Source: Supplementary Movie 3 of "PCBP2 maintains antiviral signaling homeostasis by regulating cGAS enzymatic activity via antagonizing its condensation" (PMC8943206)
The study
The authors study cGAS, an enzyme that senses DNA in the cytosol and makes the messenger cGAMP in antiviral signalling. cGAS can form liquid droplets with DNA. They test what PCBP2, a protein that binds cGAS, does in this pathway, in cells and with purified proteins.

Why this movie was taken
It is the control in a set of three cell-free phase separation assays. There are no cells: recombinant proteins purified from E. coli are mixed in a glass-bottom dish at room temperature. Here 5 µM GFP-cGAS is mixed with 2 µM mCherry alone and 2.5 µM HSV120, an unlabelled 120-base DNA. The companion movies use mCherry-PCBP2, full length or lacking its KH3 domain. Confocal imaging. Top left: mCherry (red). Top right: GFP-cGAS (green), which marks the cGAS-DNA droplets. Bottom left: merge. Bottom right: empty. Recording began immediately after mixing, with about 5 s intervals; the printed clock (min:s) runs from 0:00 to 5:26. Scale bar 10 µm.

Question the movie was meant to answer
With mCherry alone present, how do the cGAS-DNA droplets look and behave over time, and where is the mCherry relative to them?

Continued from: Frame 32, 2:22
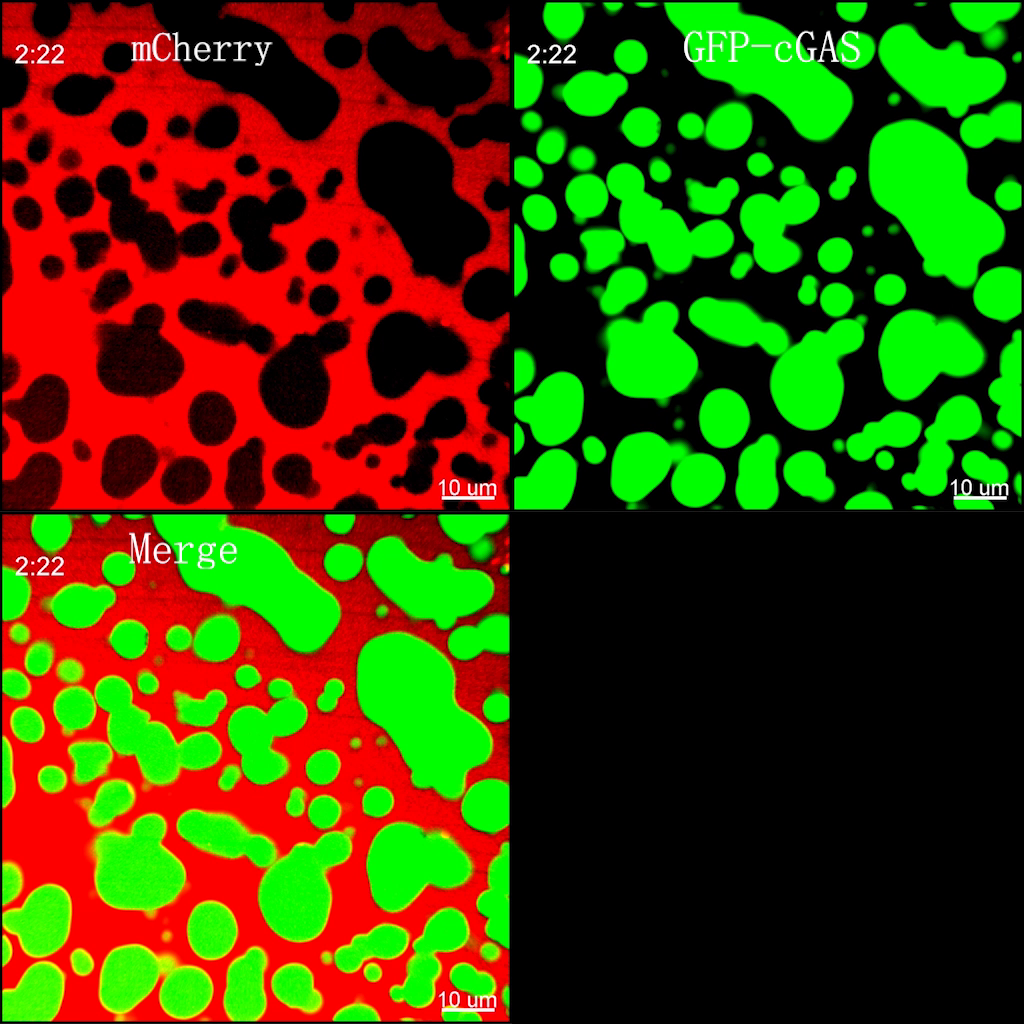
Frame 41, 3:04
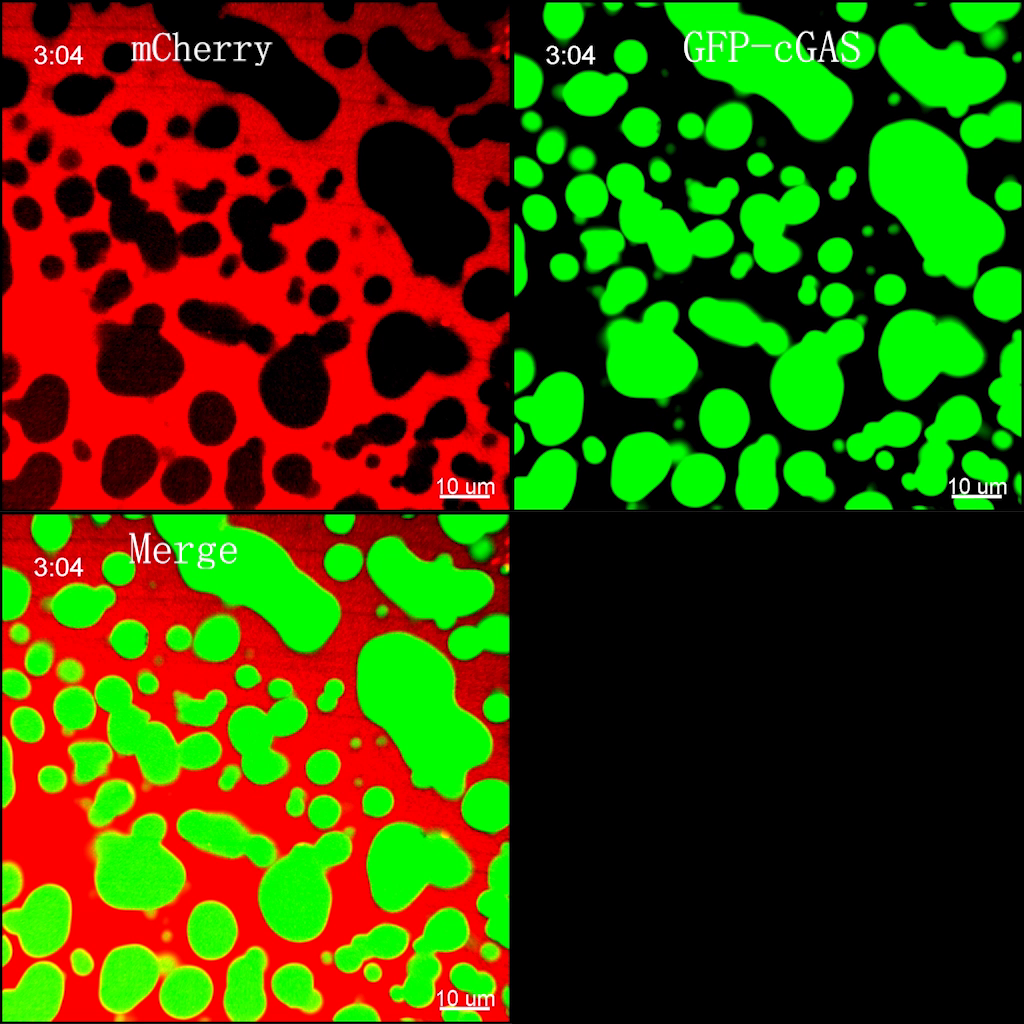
The cGAS-DNA droplets show no visible change over these 42 s, and this stillness is not a property of the droplets. The grain of the mCherry solution repeats exactly, so the 2:22 image is being held. Even the smallest, faint, blurred droplets in the gaps, probably partly out of the focal plane, keep their exact positions, as they must in a repeated picture. Updates every 46 s or so predict the next change near 3:08.

The lobes that joined by 2:22 remain distinct, but this interval cannot show whether they are rounding up. Evidence about relaxation comes only from comparing one update with the next, and there some necks have widened slowly. That favours a viscous dense phase that still flows over one that has set. Likewise, mCherry remains outside the droplets, but this adds no independent evidence about exclusion or about the slow rise in its signal.

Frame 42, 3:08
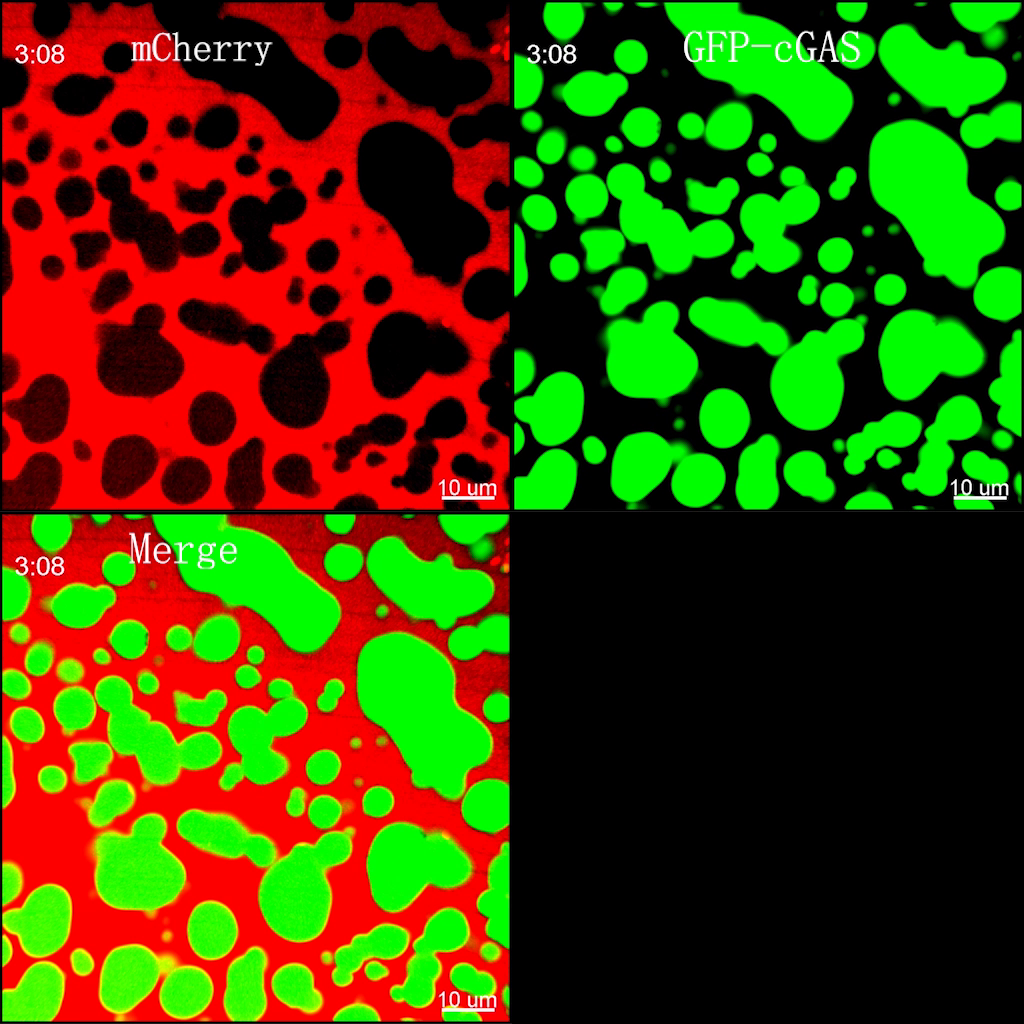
More small cGAS-DNA droplets join the layer, probably by settling from the solution above, and they continue to build joined bodies. Two isolated droplets about 3 to 4 µm across appear in gaps, and the chain near the scale bar gains a lower lobe. The small droplet beside that chain gains a lobe, and the two-lobed droplet beside the three-lobed body now touches it through a bridge about 2.7 µm wide, perhaps because a newcomer filled the gap.

The group came at 3:08 as predicted, the fourth about 46 s apart, so the image probably refreshes only that often and supply is gradual. Several faint, blurred droplets in the gaps kept their positions across this update to within about 0.1 µm. Free droplets that small would have diffused several micrometres, so these are probably attached to the glass or to other bodies, unlike the small droplets that moved by 2:22.

Older necks persist and a few are slightly wider, which fits slow flow. The newcomers leave matching mCherry voids, a fresh sign of exclusion, while the surrounding mCherry and the faint signal inside droplets on its brighter side rise a little further.

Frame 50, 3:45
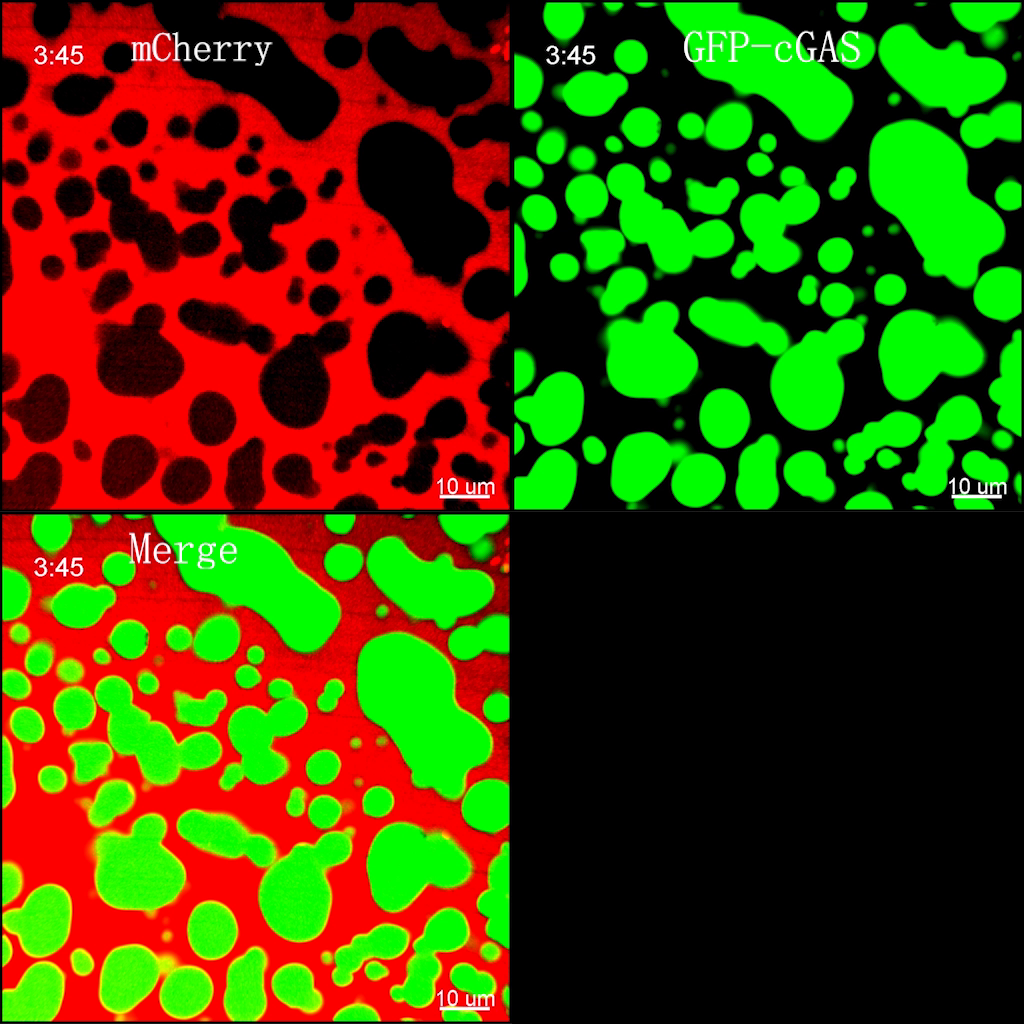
The cGAS-DNA droplets show no visible change over these 37 s. The lobe added to the chain at 3:08 stays distinct, the bridge to the three-lobed body neither thins nor thickens, and no droplet arrives, merges or shrinks. This stillness probably says little about the condensate. It falls within one of the roughly 46 s periods between updates, and even the small bright specks in the mCherry solution keep their positions, as expected if one image is being held. The same scheme predicts the next change near 3:54.

The interval therefore cannot show whether the newest contacts are relaxing, or separate a viscous or gel-like dense phase from pinning to the glass. The useful test is whether the 3:08 lobes still have necks after the next update. mCherry remains outside the droplets, but this too is probably the 3:08 observation repeated, not fresh evidence of exclusion.

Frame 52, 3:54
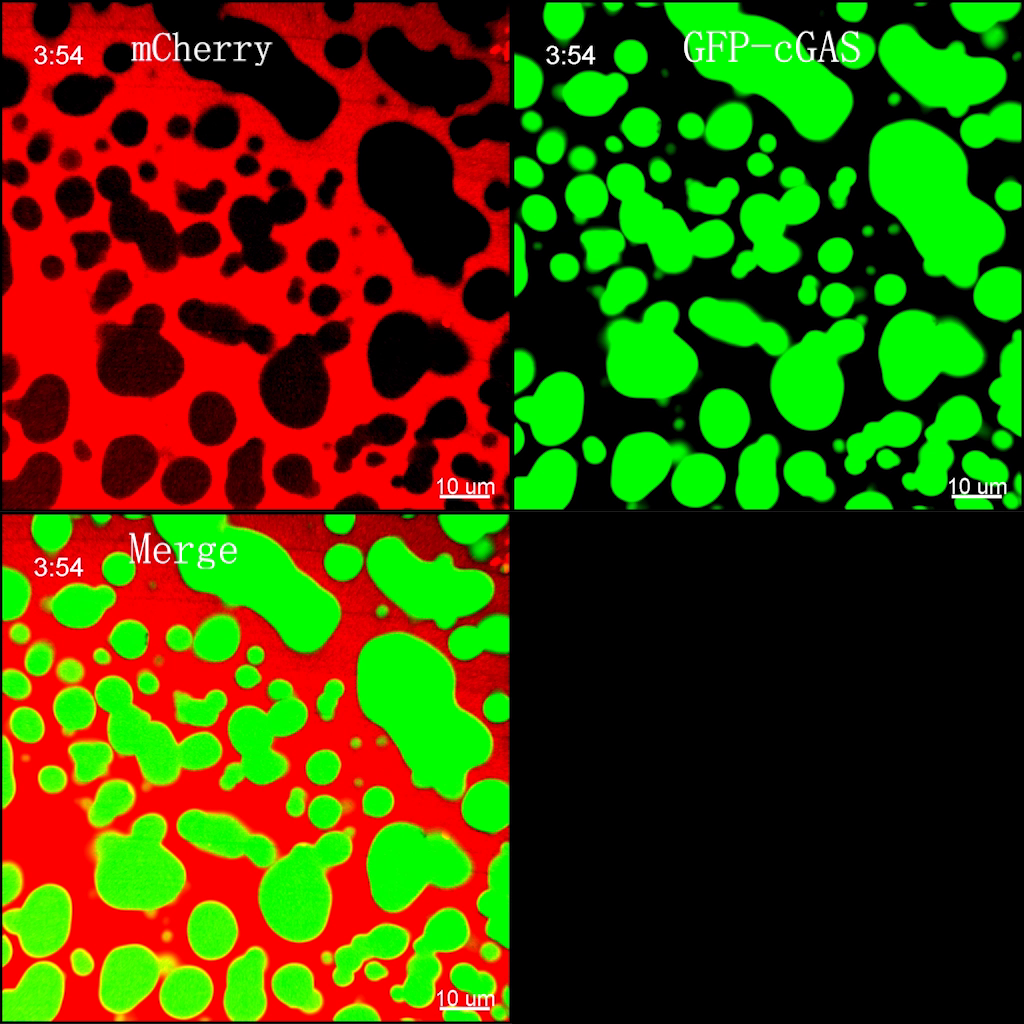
The cGAS-DNA layer is still gaining droplets, but this group is small. The short two-lobed droplet near the largest body gains a third, lower lobe about 3 µm across, a droplet appears at the field's corner beside the pair near the scale bar, and a faint blurred droplet about 2 µm across appears in a gap at the field's edge, perhaps outside the focal plane. A blurred patch beside an isolated round droplet, already faint at 3:08, grows brighter. The change came at 3:54 as predicted, which strengthens the case for updates every 46 s or so. Clear newcomers now cover about 4 µm², against about 150 µm² at 0:51 and 30 at 3:08, so supply is running down.

The lower lobe of the chain keeps its neck, but the neck widens from about 3.5 to 3.8 µm, and the bridge from the small droplet to the three-lobed body widens from about 2.9 to 3.6 µm. Contacts therefore relax over minutes, as expected for a very viscous liquid, perhaps slowed further by adhesion to the glass; a fully set gel fits less well.

The new third lobe excludes mCherry. Faint signal inside droplets on the brighter side is slightly higher than at 3:08, but the surrounding solution has brightened as well, so this need not be uptake.

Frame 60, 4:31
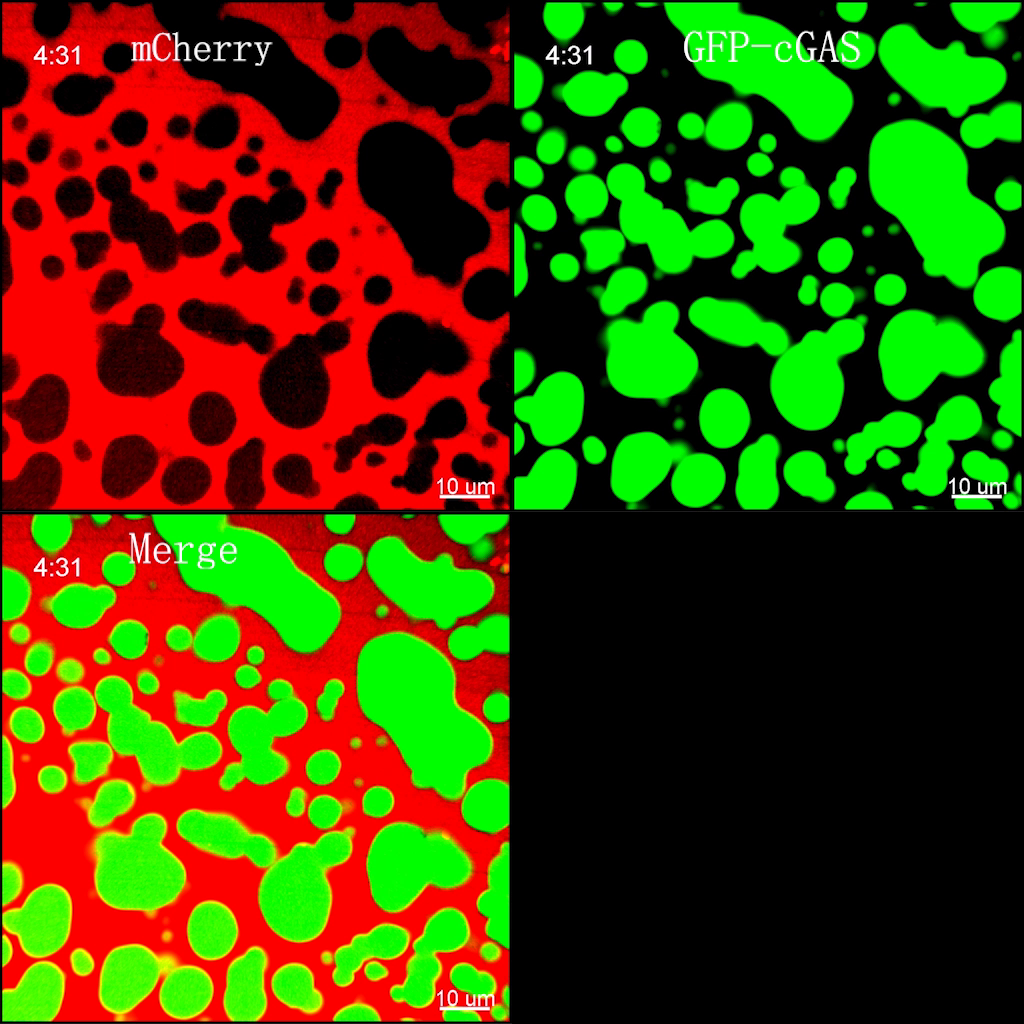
The cGAS-DNA droplets show no visible change over these 37 s: the third lobe added by 3:54 keeps its neck, the blurred patch beside the isolated round droplet neither sharpens nor drifts, and nothing arrives, fuses or shrinks. The grain of the mCherry solution repeats, so this is the 3:54 image held between the roughly 46 s updates. It cannot show whether the newest contacts are relaxing or the supply has stopped. The next change should come near 4:40.

That update could test two ideas. If the dense phase is a very viscous liquid, the neck on the new 3 µm lobe and the bridge between the small droplet and the three-lobed body should be a little wider; if it has gelled, they should stay as they are. Another small group, or none, would fit the dwindling supply seen by 3:54.

mCherry remains outside the droplets with no build-up at their edges, but this is not an independent observation of exclusion.

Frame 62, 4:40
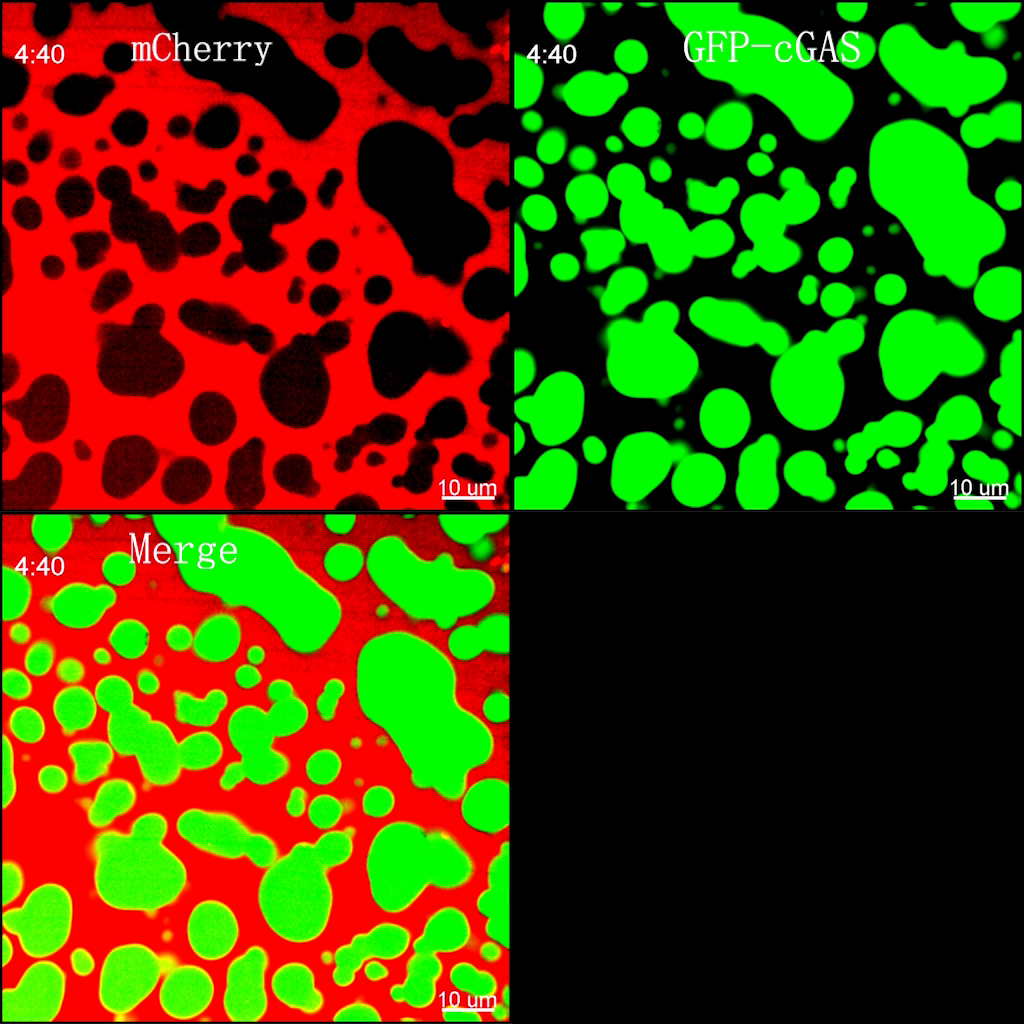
The cGAS-DNA layer has gained no clear new droplets, but an old contact is visibly coalescing. The bridge between the small droplet and the upper lobe of the three-lobed body widens from about 3.6 to 4.4 µm, so the small droplet now looks like a fourth lobe. More dense phase may be moving into the focal plane there as well, since the droplet itself also looks slightly larger. The solution's grain has changed, so the droplets were re-imaged on schedule. The absence of newcomers therefore counts, and it extends the decline in settling seen by 3:54.

Other contacts change little: the neck of the third lobe is about 3.0 µm wide, against 2.9 µm at 3:54, too small a change to separate from the slight outward shift of all outlines. Relaxation is thus slow and uneven, as expected for a very viscous liquid, with adhesion to the glass perhaps holding some bodies more than others.

mCherry still stays mainly in the surrounding solution, with no enrichment within the droplets or around their edges. The faint signal inside those on the brighter side has risen again, along with the solution where it is not saturated.

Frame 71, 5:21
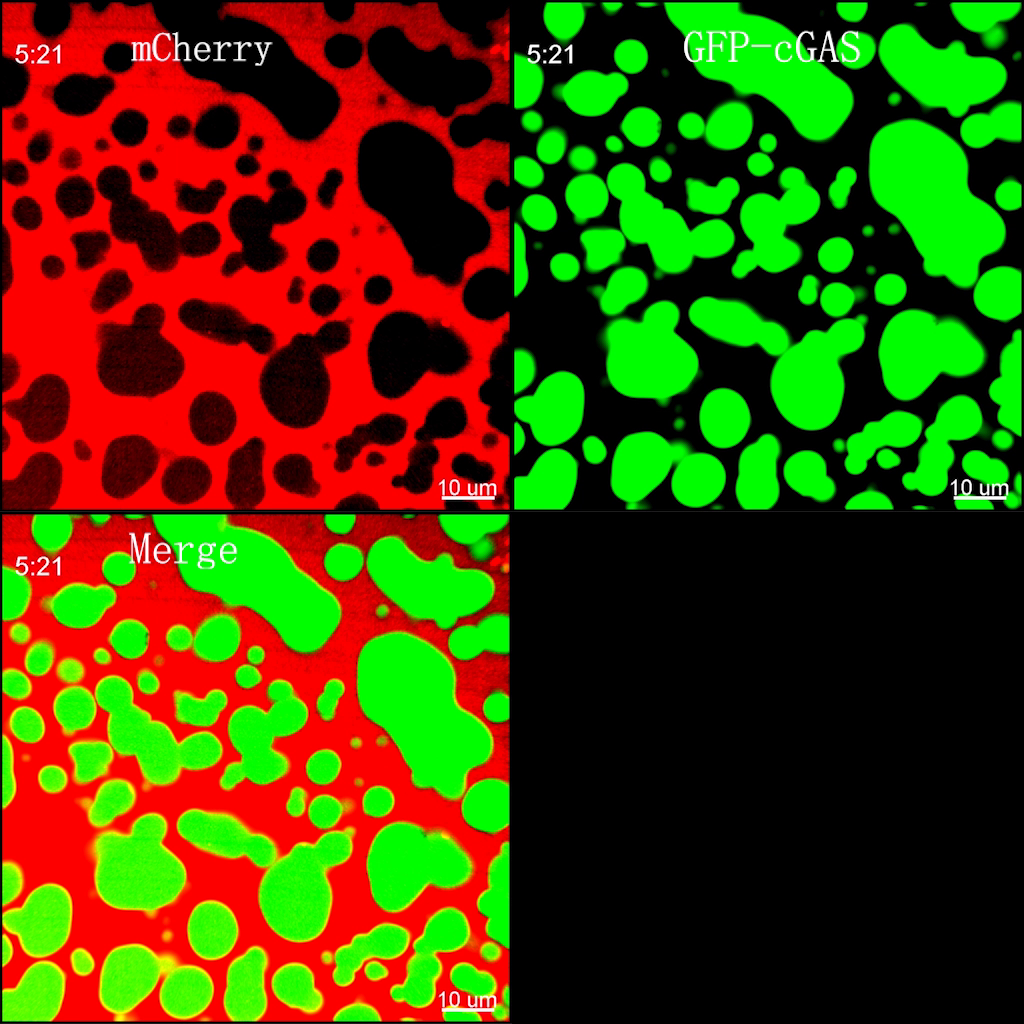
The cGAS-DNA droplets show no visible change over these 41 s: the third lobe added by 3:54 keeps its neck, the small droplets in the gaps stay in place, and none arrives, fuses or shrinks. The grain of the mCherry solution repeats, so this is the 4:40 picture held until the update expected near 5:26, and the stillness cannot show that the supply has ended or that the dense phase has gelled. What is known about relaxation comes from the earlier updates, in which necks persisted but several widened. That fits a very viscous liquid, with adhesion to the glass as a possible extra brake.

mCherry remains in the dilute solution. The faint mCherry signal inside droplets in the brighter region does not change in this held image, although it rose at every earlier update together with the solution where that was unsaturated. The surrounding mCherry is saturated in the brighter region, so these frames support exclusion qualitatively but cannot give a partition ratio for comparison with mCherry-PCBP2.

